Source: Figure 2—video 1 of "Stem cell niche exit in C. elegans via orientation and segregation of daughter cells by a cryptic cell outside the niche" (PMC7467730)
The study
The authors image the gonad in living hermaphrodite worms, using fluorescent tags, to examine the distal tip cell (DTC), which is the germ stem cell niche, the neighbouring somatic sheath cells (Sh1), and the germ cells they contact.

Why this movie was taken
It is part of a time course of gonad development, covering the period around the L4/adult transition, after the gonad has finished migrating. No mutation or RNAi treatment is given; worms were lightly anaesthetised with tetramisole. Yellow is a DTC membrane marker (lag-2p::mNeonGreen::PLCδPH). Cyan is mKate2::INX-8, an endogenously tagged gap junction protein that labels Sh1 and can also appear in the larval DTC. Single panel, DTC at left; the arrow points to the distal edge of Sh1. Each frame is a maximum projection of 1 µm confocal slices through the superficial half of the distal gonad. Images were taken every 10 min and play at 2 frames per second; the file contains repeated frames, so the total time is unsure. Scale bar 10 µm.

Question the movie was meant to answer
How do the shapes and positions of the DTC and Sh1, and the space between them, behave over time at this stage?

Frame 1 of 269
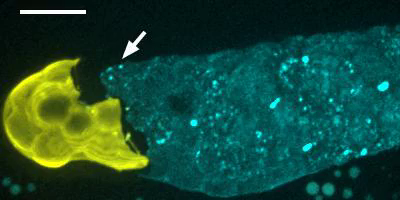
The distal tip of the gonad is a tube of germ cells wrapped by two kinds of somatic cell, and here they meet almost edge to edge. The DTC caps the blind end; from earlier work, it presents Notch ligands such as LAG-2 to GLP-1 on germ cells, keeping them as stem cells. Sh1 covers the germ cells more proximally and couples to them through gap junctions that include INX-8, supporting their proliferation.

The DTC's PLCδPH-marked membrane forms a cap drawn into curved folds around rounded, unlabelled bodies, probably germ cells it enwraps, although one dark disc could be the DTC nucleus. The cap runs about 20 µm along the germ line and ends in uneven lobes. Sh1 is already a broad, thin sheet, with INX-8 diffuse over its surface and concentrated in puncta that may be junctional plaques or vesicles. Its distal edge is ragged and roughly follows the DTC's border. The two cells nearly touch along the longer lobes, leaving small unlabelled pockets where germ cells probably lie without superficial cover from either.

The time course asks whether these borders advance, retreat or hold as adulthood begins, and so whether germ cells exchange niche contact for Sh1 contact across a wide gap or a narrow interface.

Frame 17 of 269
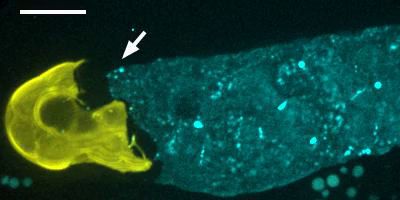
The DTC and Sh1 hold their close apposition while remodelling locally. The DTC lobes move about 0.5-0.8 µm proximally but its distal end only about 0.2 µm, so the niche lengthens slightly along the germ line or is stretched with it. Sh1's upper edge, its INX-8 puncta and even gut granules beside the proximal gonad drift the same way by about 0.5-1.2 µm, so movement of the whole tissue away from the tip probably contributes more than active niche growth. The exception is Sh1's lower corner, which now lies about 2 µm further back relative to the DTC, leaving a slightly larger uncovered pocket beside the longest lobe. That could be a small edge retraction or a tilt of the tissue.

Within the DTC, membrane folds have flattened, the larger dark body looks wider, and its smaller neighbour has lost its crisp rim. DTC membrane is probably resettling as germ cells shift beneath it, although a change in depth within the projection could contribute. The fine DTC process already present in the lower pocket persists, and a thin thread reaching into the upper pocket becomes clearer. INX-8 puncta have regrouped, some into short rows, consistent with moving vesicles or reorganising junctional plaques.

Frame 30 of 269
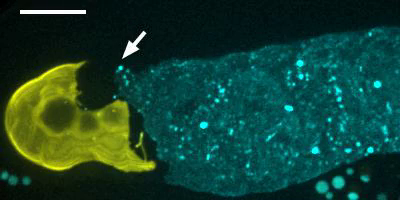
Sh1's distal edge draws back slightly while the DTC stays anchored at the tip, so the interface opens a little. The edge recedes by about 1.5 µm at the upper corner and 1 µm at the lower one, against roughly 0.5 µm or less for the DTC lobes. Bright INX-8 puncta in distal Sh1 shift about 1 µm proximally and the proximal sheet about 0.5 µm. Gut granules outside the gonad also drift about 0.6 µm away from the tip, so part of the shift is probably tissue movement or stretch, with some extra shortening or retraction of Sh1's distal margin. Thin Sh1 membrane leaving the projected depth remains possible. The upper corner has become faint between its puncta.

Inside the DTC, the bright fold around the largest dark body has relaxed, and three rounded bodies now line up more distinctly; membrane is probably resettling over germ cells, with the nucleus perhaps one of the three. The fine processes persist in the lower pocket. INX-8 clusters have again regrouped, some beside rounded shadows that have faded, suggesting that Sh1 is moulding to shifting germ cells.

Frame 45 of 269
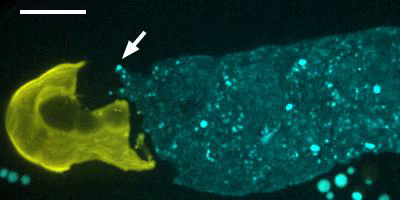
Sh1 stops sliding back as a whole and instead remodels its margin, while the DTC stays anchored. Several large INX-8 bodies across Sh1, including one in its distal part, hold within about 0.5 µm, and the DTC lobes barely move. The proximal shift seen earlier therefore has not continued. Diffuse INX-8 thins behind the upper corner, leaving a shallow step, yet the leading puncta remain in place, so a thin Sh1 extension probably persists there. The lower corner draws back by about 1 µm, although membrane curving out of the imaged depth could look similar. Elsewhere the gap remains narrow.

Smaller INX-8 puncta are more dynamic: a ring and a row have broken up, consistent with vesicle traffic or junctional rearrangement over shifting germ cells.

In the DTC, the largest dark body lengthens and its boundary with its neighbour blurs, probably as enclosed cells or the nucleus shift, while the pocket's thin process thickens into a clump.

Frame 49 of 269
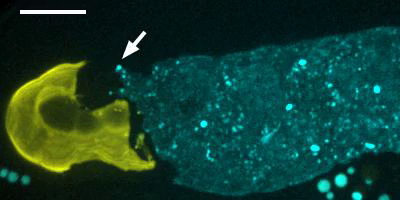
The DTC and Sh1 show no change over this interval. The DTC lobes, the clump of DTC membrane in the pocket and Sh1's distal edge all keep the same outlines, and so do the smallest INX-8 puncta. Those small puncta regrouped between earlier views, so their exact persistence suggests that this is the same acquisition shown again rather than 10 more minutes of a quiet niche.

The stillness is therefore not evidence that the interface has stabilised or that INX-8 traffic has paused. It also cannot settle whether Sh1's lower corner truly retracted or curved out of the imaged depth. The next distinct time point will have to show whether Sh1's leading puncta stay in place, as expected if a thin extension still holds them, or whether the margin draws back to join the thinner region behind them.

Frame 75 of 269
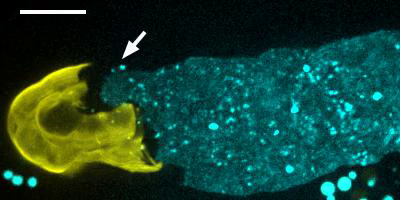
Sh1 re-extends toward the niche, reversing its earlier retraction at the upper corner. The DTC lobes and a large INX-8 body in distal Sh1 all shift proximally by about 1-1.5 µm, suggesting shared movement. Against that drift, a smooth, rounded Sh1 lobe now reaches about 3 µm further distally and fills the former step. It appears late: the pocket stays open through the first part of the interval.

The DTC also contributes, with a strip of membrane emerging below its upper lobe. Together they narrow this pocket from about 7 to 2 µm, probably moving superficial germ cells from uncovered to covered. The lobe's shape suggests Sh1 spreading over a germ cell, although slight rotation of the gonad could bring existing membrane into the imaged depth.

In the lower pocket, the DTC clump gives way to fine strands and the gap persists. The earlier recession therefore looks like a reversible local fluctuation rather than the start of steady withdrawal.

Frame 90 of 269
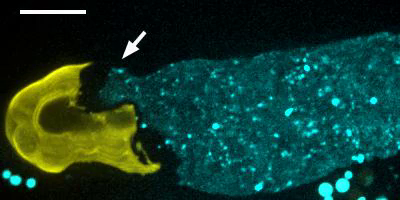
Sh1's margin fluctuates in opposite ways at neighbouring sites. Beside the lower DTC lobe, its diffuse INX-8 edge draws back about 3 µm, although the corner below holds or moves slightly distally. This enlarges the lower pocket and probably uncovers superficial germ cells. A few INX-8 puncta remain near the former edge, so thin Sh1 membrane too faint to detect may persist there.

The upper Sh1 lobe keeps its distal reach, but its rounded outline becomes ragged and narrows at the base. Opposite it, the DTC strip withdraws to a short spur, widening that gap slightly. The earlier narrowing was therefore partly transient.

The DTC stays anchored, but its lower lobe hollows out, leaving a beaded strand across the pocket. Its largest dark compartment elongates and a rounded body is outlined near the tip, consistent with membrane refitting around germ cells. Because so many contours change together, a shift in depth or slight rotation may contribute. The change appears in one step after repeated views, so its speed is unresolved.

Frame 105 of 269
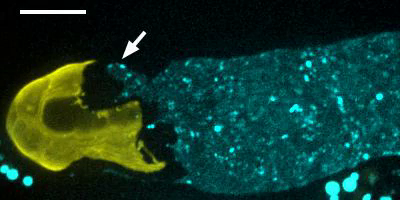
Sh1 thins and retreats along much of its distal margin, while the DTC stays anchored with little change in outline. The upper Sh1 lobe loses its lower, broad part: diffuse INX-8 there falls back by roughly 3 µm, leaving a narrow, puncta-studded arm that still reaches close to its former position. Beside the lower DTC lobe, the sheet's edge also withdraws a few micrometres, widening the pocket, whereas DTC lobes and several INX-8 bodies shift proximally by only about 1 µm.

A small INX-8 pair remains isolated in that pocket and shifts with the DTC lobe. It may mark residual thin Sh1 membrane holding contact, or INX-8 associated with the DTC. A faint strand running from Sh1's lower corner beneath the DTC could be another thin extension, so coverage may exceed what the diffuse signal shows.

More superficial germ cells probably lie uncovered for now. Inside the DTC, the fold and the rounded body near the tip lose contrast, so depth or rotation may contribute.

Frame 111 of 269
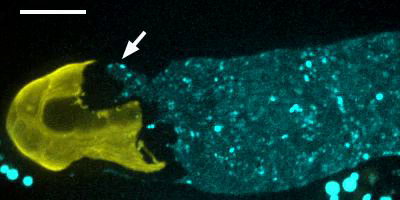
The DTC and Sh1 show no change over this interval. The hollowed lower DTC lobe with its beaded strand, Sh1's narrow puncta-studded arm and even the smallest INX-8 puncta deep in the sheet all keep their exact arrangement. Because those puncta rearranged between earlier distinct time points, this is most likely the same acquisition repeated, not a pause in membrane remodelling or INX-8 traffic.

The open questions therefore stand. The isolated INX-8 pair between the lower DTC lobe and the sheet could still mark thin residual Sh1 membrane or INX-8 belonging to the DTC, and its persistence here adds no weight to either reading. Likewise, this view cannot show whether the widened pockets will stay open, leaving superficial germ cells uncovered, or be refilled by Sh1, as the upper pocket was earlier. The next distinct time point is needed to tell.

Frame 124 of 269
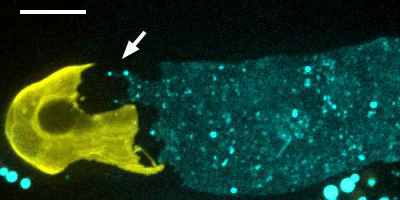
Sh1 spreads back toward the niche beside the lower DTC lobe, partly reversing its recent withdrawal. Its diffuse INX-8 edge there advances about 2.5-3 µm, while the DTC lobes and several INX-8 bodies share a distal drift of only about 0.5-1 µm. The sheet probably re-covers superficial germ cells. The isolated INX-8 pair, now apparently one punctum, meets this returning edge and no longer follows the DTC lobe, favouring residual Sh1 membrane over INX-8 in the DTC.

Elsewhere Sh1 still loses detectable coverage. The upper arm's tip fades to a few puncta, perhaps on very thin membrane, and the strand beneath the DTC disappears.

Inside the DTC, the long dark compartment shortens into a rounded one, about 5-6 µm across, with a sharp membrane rim. DTC membrane has probably closed around a germ cell's proximal side, although this could be the nucleus. The change comes in one step with brighter DTC signal, so rotation or depth may contribute.

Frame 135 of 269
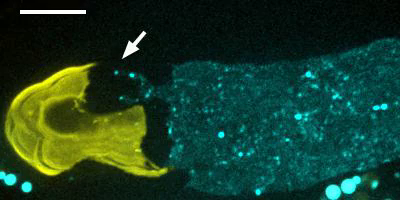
Sh1 withdraws again beside the lower DTC lobe, so its latest advance was short-lived. The DTC lobes and several INX-8 puncta share a proximal drift of about 1 µm, but the sheet's edge there recedes about 2-2.5 µm, a net retraction of little more than 1 µm. The bright punctum at the returning edge is no longer in the gap; a similar one sits on the withdrawn edge, probably the same, which would again favour Sh1 identity.

Sh1's upper arm loses its broad base but keeps its reach. Its puncta now trace a C-shaped arc joined to the sheet by a faint stalk, cupping an unlabelled space about 4 µm wide, probably a germ cell held by thin Sh1 extensions. Sh1 thus seems to retreat around persistent attachments.

The DTC stays anchored. Its outline appears doubled, with parallel copies of the rim, an inner fold and the lower margin lying slightly apart, which most likely means that the worm moved while the slices were taken. The apparent new folds near the tip, and the partial filling of the lower corner hollow over its strand, therefore cannot be read as membrane remodelling.

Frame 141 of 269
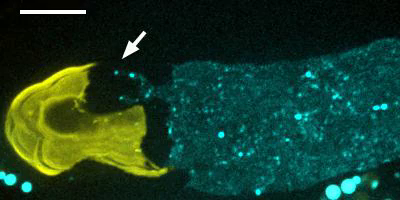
The DTC and Sh1 show no change over this interval. Sh1's C-shaped arc of INX-8 puncta, its faint stalk and the DTC's finest frayed processes all persist exactly, so this is most likely one acquisition repeated. It says nothing about whether Sh1's arm is stably attached or whether the widened gap will last.

The held view does qualify my earlier suggestion that DTC membrane had closed around the proximal side of a germ cell. The large compartment has a crisp membrane rim distally and along its flanks, but only broken strands at its upper proximal corner and no continuous rim facing the pocket. Closure may be incomplete or may not have lasted, but the doubled outlines suggest movement during the stack, which could also have blurred a rim. The interior still carries weak PLCδPH signal, about four times that of the open pocket, so a thin DTC sheet may cover the enclosed body, although out-of-focus membrane could give the same haze.

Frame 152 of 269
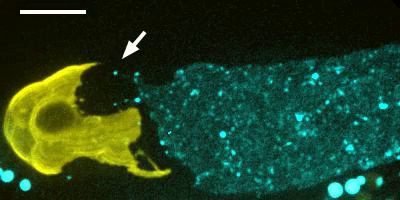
Sh1 spreads toward the niche again, through the narrow stalk that had held its upper arm. The stalk widens into a tapering lobe of diffuse INX-8, and the edge beside the lower DTC lobe advances about 2-2.5 µm. Large INX-8 bodies deeper in the sheet barely move, so this looks like margin extension rather than whole-cell sliding. The lobe meets the back of the INX-8 arc, whose leading puncta still flank the same unlabelled space. Their persistence supports thin attachments around a germ cell that Sh1 can refill along. Sh1's lower corner meanwhile recedes 1-2 µm, so gain and loss of coverage remain local.

The DTC stays anchored, and its outlines are single and sharp again. Its upper margin, lower corner hollow and strand, and rounded large compartment with a nearly continuous rim all closely resemble the arrangement at frame 124. The differences in the intervening view were therefore probably due mostly to movement of the worm during imaging, and DTC cover here has changed little. The compartment is probably an enwrapped germ cell, although it could be the nucleus.

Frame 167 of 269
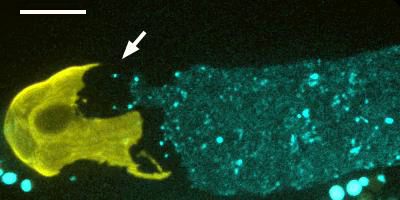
Sh1 thins again beside the lower DTC lobe while keeping its distal attachments. Its diffuse INX-8 edge there falls back about 1-2 µm, yet two marginal puncta stay nearly in place and now sit ahead of it. This again suggests that very thin membrane remains over the germ cells after the visible sheet withdraws. Above, the recently refilled lobe narrows to a neck, but its front reaches about 1 µm further distally between the arc puncta, and Sh1's lower corner also advances about 1 µm. Coverage is still being traded locally, with no overall retreat.

The DTC stays anchored. Its strand across the corner hollow becomes hooked and appears to lose its upper connection, though that link could have left the imaged depth. Internal folds and the large compartment's rim blur, so membrane may be resettling or focus may have changed.

Deeper in Sh1, INX-8 rows and a ring disperse while large bodies shift by differing amounts, consistent with vesicle traffic or junctional rearrangement.

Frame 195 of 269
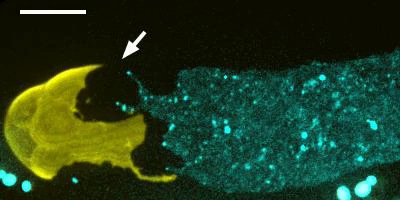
Sh1 keeps a grip on the niche border through a fork of thin membrane while the sheet behind it is remodelled. The neck first pinches to a narrow stalk, then broadens again without its upper shoulder. The upper arc puncta are now joined by a continuous INX-8 filament, and a second prong lies below. This supports the earlier inference that puncta ahead of the sheet sit on Sh1 membrane. The prongs probably hug a germ cell. Sh1's lower corner advances about 1-2 µm, then notches, leaving fine strands near the tip of the DTC process.

The DTC stays anchored at the tip, but its long process reaches about 0.9 µm further along the germ line as the hook is progressively lost, leaving one curved process of even brightness around an emptier hollow. Later, PLCδPH signal in the large compartment rises from about half to nearly all of the neighbouring lobe's level, within a still-visible outline: DTC membrane may cover it, or the imaged depth may have changed.

Deep Sh1 INX-8 bodies mostly drift about 0.5-1 µm proximally with the tissue. A bright cluster appears at the base of the fork, which could be a body moving distally or a new aggregate.

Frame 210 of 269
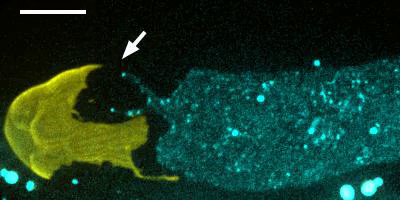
Sh1 spreads back toward the niche below its fork while drawing back above it, so coverage is again traded between neighbouring sites. Beside and below the lower DTC lobe, diffuse INX-8 fills the recent notch and forms a smooth front. That edge advances about 1-2.5 µm, and up to about 4 µm within the notch, probably re-covering superficial germ cells. The nearest large INX-8 body instead moves about 1 µm proximally, so this looks like margin spreading rather than whole-sheet sliding.

Sh1's upper shoulder recedes about 1 µm and the fork's base narrows, yet both prong tips reach nearly 1 µm further distally. The prongs therefore lengthen as the sheet behind them withdraws, consistent with attached or actively extending membrane around a germ cell.

The DTC stays anchored, but its long process begins to thin: the tip keeps its reach while PLCδPH along the middle drops to about half its former level relative to the lobe. The process is probably being drawn out, though a dip below the imaged depth could look similar. The outlines of the DTC's enclosed bodies fade. Deep in Sh1, INX-8 regroups into rows and short filaments, probably through trafficking or junctional rearrangement. Sh1's upper flank also lies lower, so slight rotation may contribute.

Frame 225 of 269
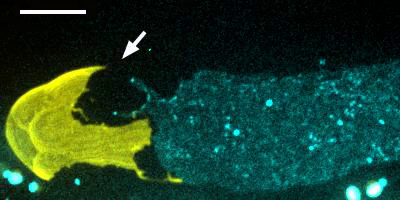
Sh1 closes most of the narrow gap facing the lower DTC lobe, so niche and sheath again nearly touch there, about 1 µm apart. The DTC lobe, the tip of its long process and Sh1's lower prong share a proximal drift of about 0.5 µm, yet diffuse INX-8 fills the indentation behind that prong, advancing about 2 µm against the drift. Sh1 probably spreads over superficial germ cells along its existing thin attachment, much as it refilled its earlier stalk. Two large INX-8 bodies in distal Sh1 move proximally by unequal amounts, which argues against the sheet sliding forward.

The upper prong's tip draws back about 1 µm relative to the DTC, and both prongs now form a thin, nearly continuous INX-8 arc around an unlabelled space, consistent with membrane hugging a germ cell. The pocket beside the DTC process stays open.

The DTC stays anchored, while its long process thins further: the middle falls to about a fifth of the lobe's PLCδPH level, leaving a faint thread with a bright, thickened end that still moves proximally. This fits a process stretched between the niche and the moving germ line. A short strand lengthens in the DTC's upper corner. Its internal outlines sharpen again, so their earlier fading was not lasting loss; focus or rotation may contribute.

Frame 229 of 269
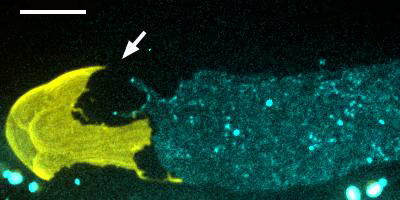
The DTC and Sh1 show no change over this interval. Sh1's forked prongs, the DTC's long process and even the smallest INX-8 puncta keep their exact arrangement, so this is most likely one acquisition repeated. It cannot show whether Sh1's renewed near-contact with the lower DTC lobe will last.

The held view does refine my reading of the lower prong as purely Sh1. At its foot, a small patch carries both INX-8 and PLCδPH signal, and a fine arched strand with weak PLCδPH appears to run from it toward the corner of the DTC lobe. A thin DTC process therefore probably meets or overlaps Sh1 membrane here, so the two cells may touch beyond their main edges. Because this is a projection, the membranes could instead lie at different depths, and some of the INX-8 could belong to the DTC itself.

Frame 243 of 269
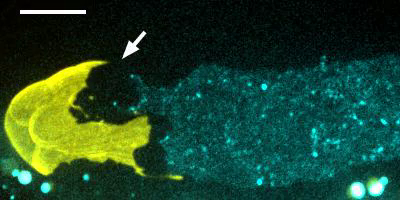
Sh1 gives back the cover it had just gained facing the lower DTC lobe and spreads above it instead, so the near-contact there was transient. The DTC lobe hardly moves, but Sh1's diffuse edge recedes about 2 µm and the gap reopens to about 2.5 µm, probably uncovering superficial germ cells. A few puncta ahead of the recessed edge may mark thin membrane left behind.

At the same time, diffuse INX-8 fills the notch behind the upper prong, broadening the fork's neck. The prong tips keep their distal reach while their arc becomes patchier, again suggesting that Sh1 refills along persistent attachments, probably around a germ cell.

The DTC stays anchored and its long process keeps its reach, but only as a bright end on a still fainter thread, so the connection between them remains tenuous. The DTC's folds sharpen and an oval body is outlined near the lower edge, probably an enwrapped germ cell. The change appears in one step, with shared upward drift and rearranged INX-8 bodies, so slight rotation or depth may contribute.

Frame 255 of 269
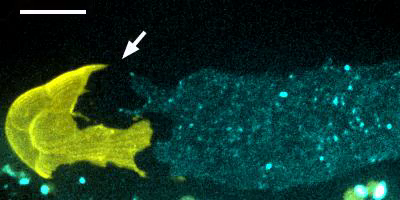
The DTC loses the thinned middle of its long process beneath Sh1's lower corner, while its main lobes stay anchored. The thread that had faded over the preceding views drops to near background for about 4 µm beyond a short stump, and a blurred, dimmer PLCδPH patch remains at the former tip. The stepwise thinning that came first fits a process stretched until it is too thin to detect or breaks, better than withdrawal from the tip; the blur of the patch suggests that some of it has also dipped out of focus. The strand in the corner hollow also shortens, so the niche has fewer detectable fine contacts over nearby germ cells.

Sh1 recovers about 1 µm beside the lower DTC lobe, narrowing that gap again, while its neck thins back into two prongs. The upper tip keeps its reach and the lower draws back slightly, again fitting persistent attachments with fluctuating sheet between them.

Inside the DTC, the oval body near the lower edge fades and the large compartment's proximal boundary becomes visible. The upper flanks of both cells lie lower, so rotation or depth may contribute.

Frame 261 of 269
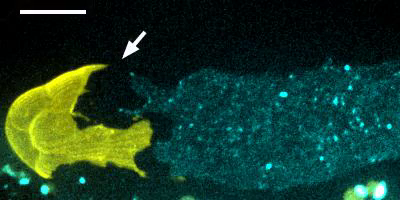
The DTC and Sh1 show no change over this interval. Sh1's two prongs, the DTC's short stump and the smallest INX-8 puncta all keep their exact arrangement, so this is most likely one acquisition repeated. It cannot show whether the DTC's long process has been lost for good or whether Sh1's recovered edge beside the lower DTC lobe will last.

The held view does bear on the possible contact at the foot of Sh1's lower prong. Small PLCδPH specks remain there, only about 1 µm from the margin of the lower DTC lobe, so they are probably short DTC processes from that lobe meeting or passing under the prong. The faint patch beyond the stump is different: it lies about 4 µm from the nearest visible DTC membrane and may be a detached fragment or the end of a process too thin or too deep to detect. The niche may therefore touch Sh1 and nearby germ cells slightly beyond its visible border.

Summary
The DTC caps the germ line and, from other work, keeps germ cells as stem cells through Notch ligands. Sh1 covers and couples to more proximal germ cells. The picture changes only once every 15 file frames, giving 18 acquisitions; at 10 min each they span 170 min.

Sh1 and the DTC began nearly edge to edge (frame 1, 0 min). Sh1's margin drew back, then refilled the upper pocket by frame 75 (50 min). By frame 135 (90 min) its broad sheet had withdrawn, leaving an INX-8-marked arm, which became a fork by frame 195 (130 min). Cover facing the lower DTC lobe was repeatedly lost and regained until the end (frames 210-261, 140-170 min).

The DTC stayed capped on the tip, but "anchored" understates its change. Its lobes advanced steadily to about 4 µm further proximal while its distal end moved about 0.3 µm. Its long process lengthened by about 5 µm, thinned in the middle from frame 210 (140 min), and by frame 255 had parted visibly from its tip. Its dark compartments also filled in, the largest by frame 195, through added cover or a change in depth or rotation.

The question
Partly answered. Sh1 stays close to the DTC throughout, but the outcome differs by site. Facing the lower DTC lobe, the gap fluctuates without a lasting trend: about 1 µm (frame 1), 3.5 µm (frame 135), 1 µm (frame 225), then 2.5-3 µm on average (frames 243-261), although one bulge of Sh1 still comes within 1 µm. Above, Sh1's leading tips stay about 2-4.5 µm from the upper lobe, but the broad sheet falls up to about 11 µm behind them. As a result, the area of the interface covered by neither visible cell roughly doubles by frame 195, from about 50 to 125 µm² at a middle threshold, and stays enlarged. This is a partial opening of the border, not only fluctuation.

One animal, half-depth projections, possible rotation, movement during at least one stack (outlines doubled in frames 60-74 and probably 135-149) and dim INX-8 signal limit measurement of true gaps. The mKate2::INX-8 tag matters too: one study finds that it shifts Sh1 distally and reduces bare regions (PMC9473689), which another group disputes (PMC9467509). Unlabelled germ cells mean their cover, division and fate were not observed.

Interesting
1. Sh1 leaves puncta and thin prongs when its sheet withdraws, then refills along them (frames 135, 152, 195-243). They may be adhesions around a germ cell. I am fairly confident of the pattern but not of adhesion. An untagged-innexin strain with a separate Sh1 membrane marker and a germ cell membrane marker, plus adhesion knockdown, would test this.

2. The DTC lobes (about 4 µm) and INX-8 bodies inside Sh1 (about 5-6 µm) move steadily away from the tip. This fits a proposal that germ cells moving proximally tow DTC membrane from a stationary cell body around the adult molt (PMC11488634), and the process that stretched, thinned and parted fits it too. However, gut granules beside the proximal gonad move about 7 µm the same way, while those beside the tip hardly move for most of the movie, so lengthening or a posture change of the body could carry everything. Confidence in the cause is low. Full-depth imaging with germ cell and body-wall landmarks, with germ cell proliferation blocked, would separate these.

3. PLCδPH specks persist about 1 µm from the lower lobe at the foot of Sh1's prong, and a patch remains beyond the parted process (frames 229, 255, 261). The first are probably short niche processes; the second could be a shed fragment or a hidden contact. Confidence is low. Super-resolution or electron microscopy, and photobleaching of the DTC to test continuity, could decide.

